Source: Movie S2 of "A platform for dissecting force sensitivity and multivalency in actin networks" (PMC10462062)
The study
The authors build a cell-free system from purified proteins to study how myosin forces affect actin-binding proteins. They engineer linkers carrying two CapZ capping proteins (which bind barbed, or plus, ends), intended to join actin filaments in pairs. One version is made of two halves with complementary DNA strands.

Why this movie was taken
It tests one half-linker alone, half-CPC-DNA 1 (capping protein, HaloTag carrying a dye, and a DNA strand), in a gliding assay, where surface-bound motors act on filaments. The motor is myosin-5, plus-end directed, with ATP; filaments are chicken muscle actin stained with fluorescent phalloidin. TIRF microscopy. Left: half-CPC-DNA 1 (magenta). Right: F-actin (black on white), same field. Clock read as min:s, 00:00 to 04:48; the methods give one image every 2 s. Scale bar 10 µm. The surface is probably unpatterned, but this is not stated for this movie.

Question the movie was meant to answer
How do the half-CPC-DNA 1 spots behave over time, and how does this relate to the actin filaments?

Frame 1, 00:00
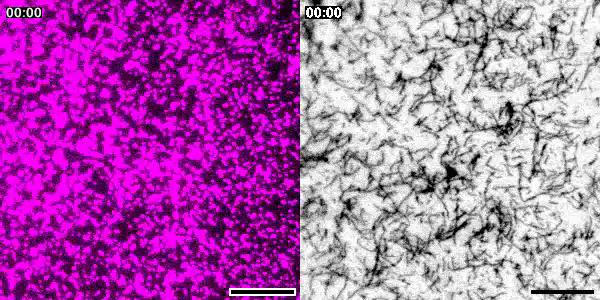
Myosin-5 motors fixed to the glass are here to push actin filaments across the surface using ATP. Because each motor steps toward the barbed end while anchored, a filament should glide with its pointed end leading and its barbed end trailing. CapZ binds barbed ends tightly, so a half-CPC-DNA 1 bound to a filament should ride as a dyed spot at its rear. Without the complementary half, its DNA strand has no partner, so it should cap single filaments rather than join them in pairs. The movie can therefore test whether the tagged CapZ still finds barbed ends and stays there while motors move the filament.

At this moment F-actin lies on the surface as a crowded mat of short, often bent filaments, mostly a few micrometres long, crossing one another and gathering into denser clumps. The clumps could be chance overlap or aggregation; they are not evidence of CapZ linkage. Half-CPC-DNA 1 covers the field so densely that its spots merge, and they overlap the filaments only slightly more than chance would give. Much of it is probably stuck to the surface or otherwise off filaments, though the saturated display prevents counting. Capped ends cannot yet be picked out, and one frame cannot show gliding; spots travelling with filament tails would be the telling sign.

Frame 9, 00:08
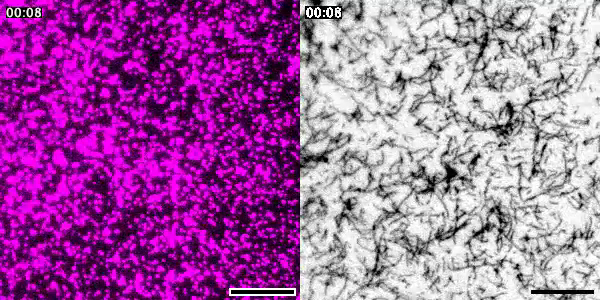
Myosin-5 is not yet moving the actin. Over these 8 s clumps and single filaments alike keep their places and shapes, with no measurable rearrangement. A myosin-5B gliding assay at 1 mM ATP gave about 0.16 µm/s (PMC6726715), enough for more than a micrometre here, so sustained gliding should show. Motors without ATP hold actin rigidly, so ATP may not yet have reached them in sufficient amount. Inactive heads, or barbed ends capped by half-CPC-DNA 1 that is itself stuck to the glass, could also hold filaments, but would have to hold nearly all of them. The frames cannot separate these.

The half-CPC-DNA 1 spots also stay put while their signal fades across the field, so merged patches begin to resolve into separate spots. Fading in place most likely means dye bleaching, although some protein leaving the surface is possible. With the filaments still, capped barbed ends and surface-stuck protein would look the same, so barbed-end binding remains untested.

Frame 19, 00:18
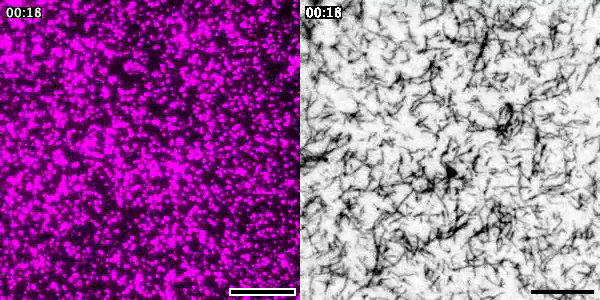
Myosin-5 begins to move the actin mat near the end of this interval. The filaments stay almost perfectly still until about 00:12; from about 00:14 the fine filaments start to shift, and by 00:18 many have changed position or curvature while the larger clumps keep their places. The start is spread across the field, as expected if most motors become active together rather than one tangle giving way. ATP reaching a working level at the surface would do this, but ATP is not reported here, so that is a guess. The displacements are still too small to follow single filaments gliding lengthwise.

Half-CPC-DNA 1 does not yet move visibly with the actin. Its patches dim in place and break into smaller spots, as expected from continued bleaching. Most visible protein looks fixed to the glass, and so little gliding has occurred that spots on barbed ends would hardly have left their starting points.

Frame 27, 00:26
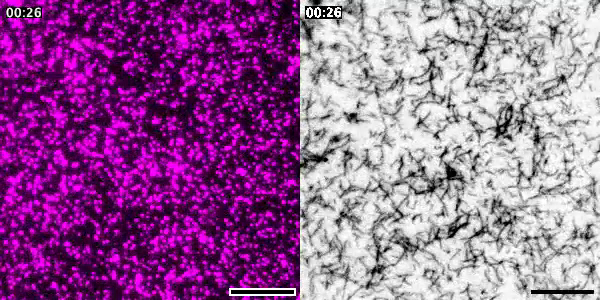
Myosin-5 now keeps the actin in continuous motion, and the first half-CPC-DNA 1 spots travel with it. Fine filaments shift at every image, while the densest clumps hold their positions. The loop-shaped clump opens into more separate strands, and a compact knot of actin appears in a formerly sparse area by 00:24. Filaments gliding into an obstacle or across each other could make such a knot, without any CapZ linkage. Some longer curved paths look more like strings of shorter pieces; overlapping filaments may have moved apart, or motor strain may have broken some.

At least three half-CPC-DNA 1 spots creep steadily along smooth paths, covering 0.5 to 1 µm in 6 to 8 s. Actin is denser ahead of each spot than behind it, which is the arrangement expected for CapZ riding a trailing barbed end. The great majority of spots stay in place and dim, so surface-stuck protein still dominates the view, with no matching cluster evident at the new knot.

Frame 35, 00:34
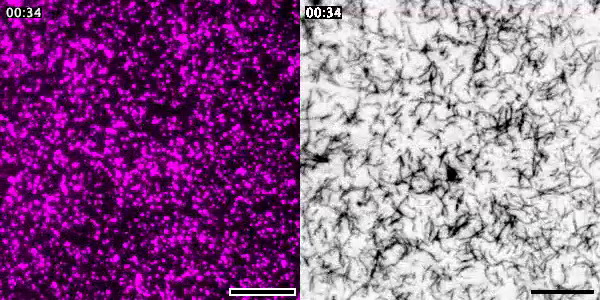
Myosin-5 is gliding filaments through a mat in which some actin stays trapped, and a minority of half-CPC-DNA 1 rides along. At least seven spots move in sustained directions during these 8 s, covering about 0.7 to 1.3 µm at roughly 0.1 µm/s. Most have actin ahead of them and little behind, so they probably mark trailing barbed ends. CapZ thus appears to hold on while motors carry its filament across the surface.

The moving filaments also change the mat. The central clump draws into a denser, solid triangle, mostly by 00:30, and then stays put, while the former loop-shaped clump separates further into side-by-side strands. Filaments gliding in different directions could pile up at a held point and clear from another. The longer path leading to the triangle looks more broken up, which fits severing or pieces gliding apart, although compression makes fine gaps unreliable.

Most half-CPC-DNA 1 spots remain fixed and fading, with no distinct cluster building at the triangle. The compaction gives no sign of capping-protein linkage, as expected for a lone half.

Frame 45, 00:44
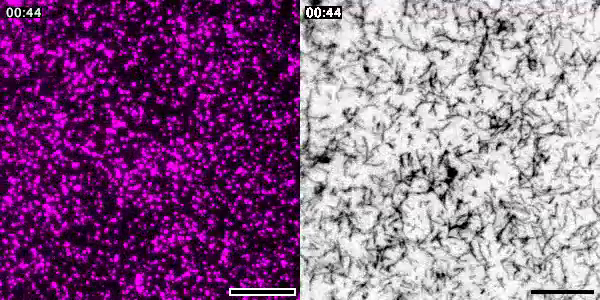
Half-CPC-DNA 1 spots keep riding behind gliding filaments as myosin-5 moves them. At least eight spots travel along smooth paths here, some covering 1.2 to 1.4 µm in 8 to 10 s, and the longest-followed all have actin ahead of them. One, to the upper right of the dense triangle, has been moving since about 00:26 and sits at the rear of a filament that leads it onward. Steady travel over this time shows that a capped end can stay attached under gliding forces.

Gliding also redistributes the mat. The strands of the former loop-shaped clump collapse into a smaller tangle by about 00:38, and filaments come to border a mostly bare patch below the anchored triangle. The thick curved path in the lower left thins into short pieces, so actin that had seemed held was able to leave. Pieces gliding apart, severing and detachment are all possible there.

Most half-CPC-DNA 1 keeps its pattern and fades, even where actin clears from the bare patch. These spots are therefore mostly stuck to the glass, separate from the mobile minority.

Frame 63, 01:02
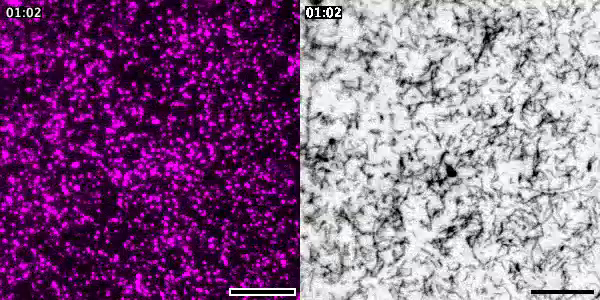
Myosin-5 carries many capped filaments past protein that stays fixed. At least fifteen half-CPC-DNA 1 spots glide during these 18 s, several covering 1.4 to 2.5 µm at a little over 0.1 µm/s. The spot followed since 00:26 at the upper right reaches almost 4 µm of net travel by 01:02. The spots move smoothly, turn gradually and mostly have actin ahead, as expected when each follows the path taken by its own filament. CapZ therefore remains at barbed ends through many micrometres of combined travel, while its lone DNA half joins nothing visibly.

The actin clumps mostly prove temporary. The row of upright filaments beside the dense triangle disperses by about 00:52, and the left-edge clump opens from 00:50, while a loose cluster gathers elsewhere. Filaments gliding through one another and parting again would produce this without stable cross-links. The triangle's core stays fixed, so it is probably stuck to the glass or tightly tangled.

The larger, immobile half-CPC-DNA 1 population keeps its spot pattern with only slight further fading.

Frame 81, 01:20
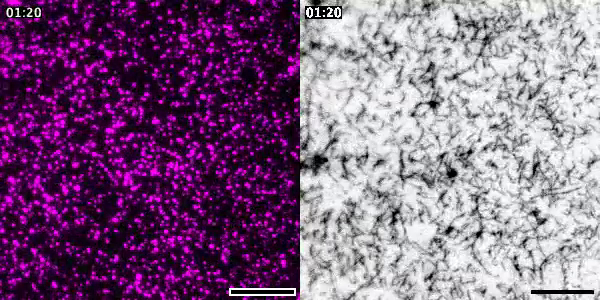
Myosin-5 keeps filaments gliding, and half-CPC-DNA 1 continues to trail on some of them. At least seven spots travel here, the longest-followed covering 1.0 to 1.5 µm in 10 to 12 s with more actin ahead than behind. They run in different directions, including two below the dense triangle, as expected for filaments whose orientation on an unpatterned motor surface is random.

Crossing paths keep building and dissolving local gatherings. The loose cluster above the triangle draws inward to a small, dark knot at its lower end by 01:20, and the left-edge clump condenses from about 01:14. Meanwhile the splayed bundle near the top disperses into short, separate filaments. The triangle loses its upper arm and rounds up between 01:10 and 01:14, so its core is anchored but its edge still exchanges filaments. Traffic of gliding filaments around held points could explain these changes without linkers.

Most half-CPC-DNA 1 stays in place, with no distinct enrichment at either condensing knot, so the knots are not evidence of capping protein gathering actin.

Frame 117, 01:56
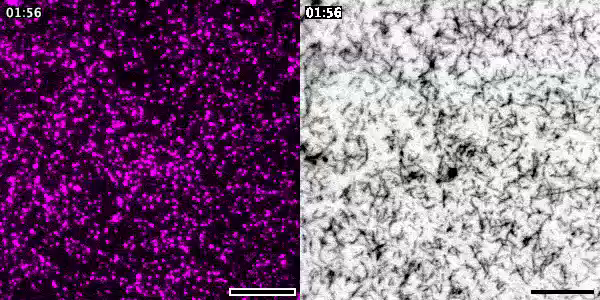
Myosin-5 continues to glide capped filaments, and one near the stuck core shows the arrangement clearly. Just left of the core, a half-CPC-DNA 1 spot travels about 2.9 µm between 01:32 and 01:52, and a short filament stretches ahead of it as both move. This is the layout expected of CapZ on a trailing barbed end. At least fourteen spots can be followed for part of these 36 s, most with more actin ahead than behind.

The gliding traffic turns over the gatherings. The small knot above the core loosens by about 01:32, a new cluster forms in the lower left around then and disperses by 01:50, and filaments largely fill the bare patch below the core by 01:44. That glass was therefore open to actin. Between the core and the left edge, actin gathers at the foot of an upright strand by 01:44, perhaps snagged as filaments glide past.

Free filament ends have also become more frequent for the amount of actin than before gliding began, which suggests shorter pieces. Motor-driven fragmentation is known in other motility assays (PMC7948409), but no single break can be seen here. Most half-CPC-DNA 1 remains fixed.

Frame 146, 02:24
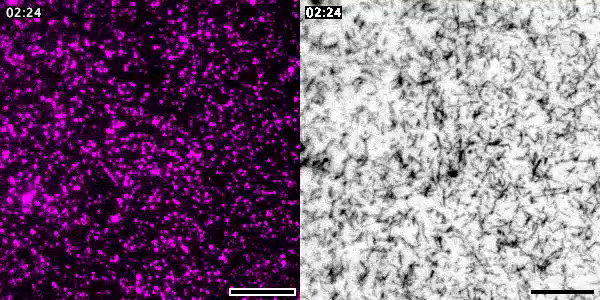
Myosin-5 keeps the filaments gliding, with some half-CPC-DNA 1 still travelling behind them. At least five spots can be followed here. One to the upper right of the stuck core moves almost 2 µm between 01:56 and 02:12, and another in the lower left continues a path begun earlier, reaching 3.4 µm of net travel by 02:10. Both have more actin ahead than behind, so CapZ probably stays on the barbed end for tens of seconds.

The gatherings loosen as filaments move on. The dense knot well above the core spreads out by 02:10, the actin at the foot of the upright strand thins by about 02:20, and filaments leave the core's outer edge while its centre stays in place. These fit temporary crowding around held actin rather than lasting cross-links.

Most half-CPC-DNA 1 keeps its fixed pattern. A bright patch appears abruptly by 02:22 near the left edge, about level with the core, without a matching actin clump, and is still there at 02:24. It is possibly an aggregate landing from solution, and it does not move with the filaments.

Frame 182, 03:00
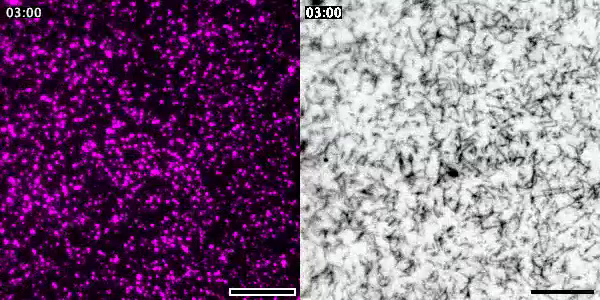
Myosin-5 is still gliding filaments around a few anchored points, and half-CPC-DNA 1 rides on some of them. At least seven spots can be followed in these 36 s. One left of the stuck core travels about 1.8 µm toward it between 02:46 and 03:00, with actin ahead of it, and others cover 1.5 to 1.8 µm in similar times. For several of these the mat is too crowded to tell which filament leads, so their barbed-end position is inferred from the shared motion.

The left-edge clump shrinks steadily, losing most of its filaments by 02:48 and leaving a small, dense dot that stays fixed. Toward the right edge, filaments draw into a compact spindle by 02:36 that thins into a strand from about 02:48. The core stays put, and filaments gather again on its upper right by 02:54, so its edge can gain as well as lose passing actin.

Most half-CPC-DNA 1 keeps its fixed pattern. The bright patch near the left edge does not move; it breaks into smaller spots from about 02:34 and fades into the surrounding signal by about 02:48, which fits bleaching or gradual loss of a stuck aggregate.

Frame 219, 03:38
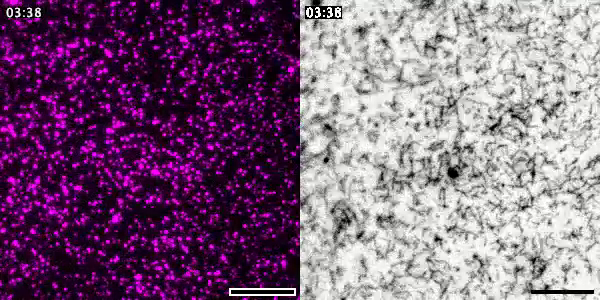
Myosin-5 keeps filaments gliding past a few stuck points, with half-CPC-DNA 1 at some trailing ends. Far to the right of the core, one spot travels about 3 µm between 03:12 and 03:36, following the tail of a filament that curves away ahead of it. At least nine spots can be followed during these 38 s, and they still move at about 0.1 to 0.15 µm/s. The motors therefore still move capped filaments after some three minutes, and the cap does not stop them from gliding.

Filaments gather in the lower left from about 03:06 into a dense tangle by 03:26, and upright strands collect above the core by 03:12, then largely disperse by 03:38. The core and the small dot near the left edge stay fixed, which fits actin stuck to the glass while mobile filaments pass and collect around it.

The filaments are shorter than at the start, judged by more free ends for the amount of actin, but this is not a new change in this interval; it has hardly altered since about 01:50. Most half-CPC-DNA 1 remains fixed and does not build up at the new tangle.

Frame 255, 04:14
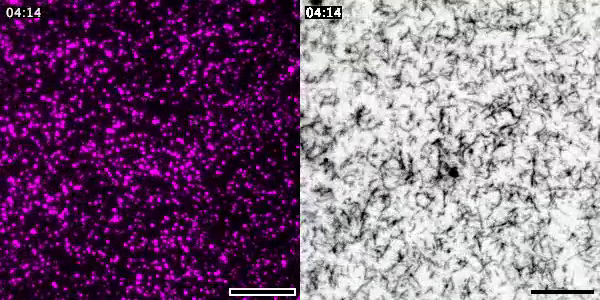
Myosin-5 continues to transport capped filaments while local tangles come and go. At least eleven half-CPC-DNA 1 spots can be followed in these 36 s. One in the lower right moves about 2.6 µm between 03:38 and 03:58, and one near the left edge covers about 2.5 µm between 03:54 and 04:14. Most of the longer-followed spots have more actin ahead than behind, as expected for trailing barbed ends.

The lower-left tangle holds until about 03:50, then spreads into separate filaments by 04:14, so it too was temporary. A clump near the lower right also disperses. Meanwhile two upright strands left of the stuck core darken by 03:56, collect actin at their feet by 04:02 and loosen by 04:14. This resembles the earlier snag: gliding filaments probably accumulate where something holds them, then move on.

The core and the small dot near the left edge stay fixed. Most half-CPC-DNA 1 also keeps its place and marks neither the gathering nor the dispersing sites. The moving and fixed spots coexist in the same areas, so the difference lies in what each protein is bound to rather than in where motors work.

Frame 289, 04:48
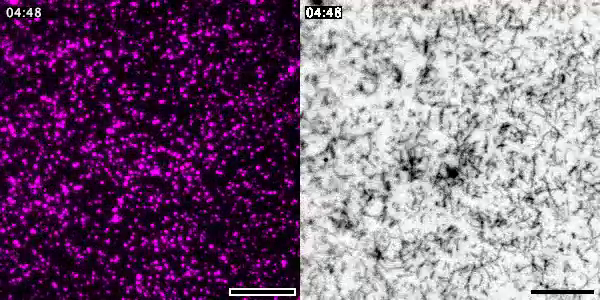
Myosin-5 is still moving filaments late in the movie, and a few half-CPC-DNA 1 spots still trail on them. Above and to the left of the core, one spot travels about 1.7 µm between 04:14 and 04:30, and another near the left edge covers about 1.6 µm by 04:36, each with more actin ahead than behind. Fewer spots can be followed than before; with so much dye faded, this need not mean that fewer filaments are capped.

The two upright strands left of the core draw in neighbours from about 04:30 and become a dense, splayed clump by 04:48, and filaments fan out from the core's upper right. Trailing barbed ends held at a stuck site could splay filaments this way, but their polarity is unseen and simple snagging would look similar. Meanwhile the dark row above and to the right of the core disperses by about 04:42, and short filaments refill the sparse lower-right area. The core and the small left-edge dot do not move.

Most half-CPC-DNA 1 still sits in fixed spots and is not visibly enriched at the splayed clump. The final state is therefore a stuck majority with a mobile, barbed-end-bound minority among it.

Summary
Myosin-5 fixed to the glass steps toward barbed ends, so a free filament should glide pointed end first, with any capping protein riding at its rear. The actin mat is still until about 00:12, starts moving at about 00:14, and keeps moving to the end. From about 00:18 some half-CPC-DNA 1 spots travel along smooth, curving paths at about 0.13 µm/s, some for 3 to 4 µm, close to the 0.16 µm/s reported for myosin-5B gliding (PMC6726715). On average, actin lies at and ahead of a moving spot for more than a micrometre and is sparse behind it. Most other spots stay fixed and fade, quickly until about 00:45 and more slowly later. Actin clumps form and disperse over tens of seconds around a few stuck points, such as the central core. Crossing and snagging of gliding filaments probably explains this without cross-links.

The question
Half-CPC-DNA 1 behaves as two populations. A mobile minority moves with actin and sits at the trailing end of its filament, as seen left of the core from 01:32 to 01:52 and at the right from 03:12 to 03:36. Actin at a given site rises as the filament arrives and falls to background within about 4 s after the spot passes. Because myosin-5 drives filaments pointed end first, this places the protein on barbed ends, so the HaloTag and DNA strand do not stop CapZ from binding there and holding on during gliding. The fixed majority does not follow the actin and is probably stuck to the glass. The mobile share cannot be counted exactly, because dense fixed spots hide many moving ones. No lasting pairing of filaments is evident, as expected for a lone half, but the crowded mat cannot exclude it.

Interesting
1. Gliding begins only about 14 s into the movie, across the field at once. The companion movie of the other half-linker shows a similar delay of 10 to 16 s. ATP may have just been added and was still reaching the motors. Confidence is high for the delay and low for the cause. Recording with a timed ATP exchange would test it.

2. Filaments become shorter after gliding starts: free ends per length of actin rise by about 40% by 01:50, then change little. Motor-driven fragmentation is known from other motility assays (PMC7948409), but light damage or exchange of long for short filaments is possible. Confidence is moderate for the shortening and low for the cause. Sparse filaments, followed with and without ATP and at lower light, would separate these.

3. Capping-protein signal falls fast, then slowly. A loosely bound pool may leave while a firmly attached pool bleaches, or bleaching alone may have two phases. Confidence is moderate for the pattern and low for the cause, since the early display is saturated. Raw intensities at several exposure intervals would distinguish loss from bleaching.

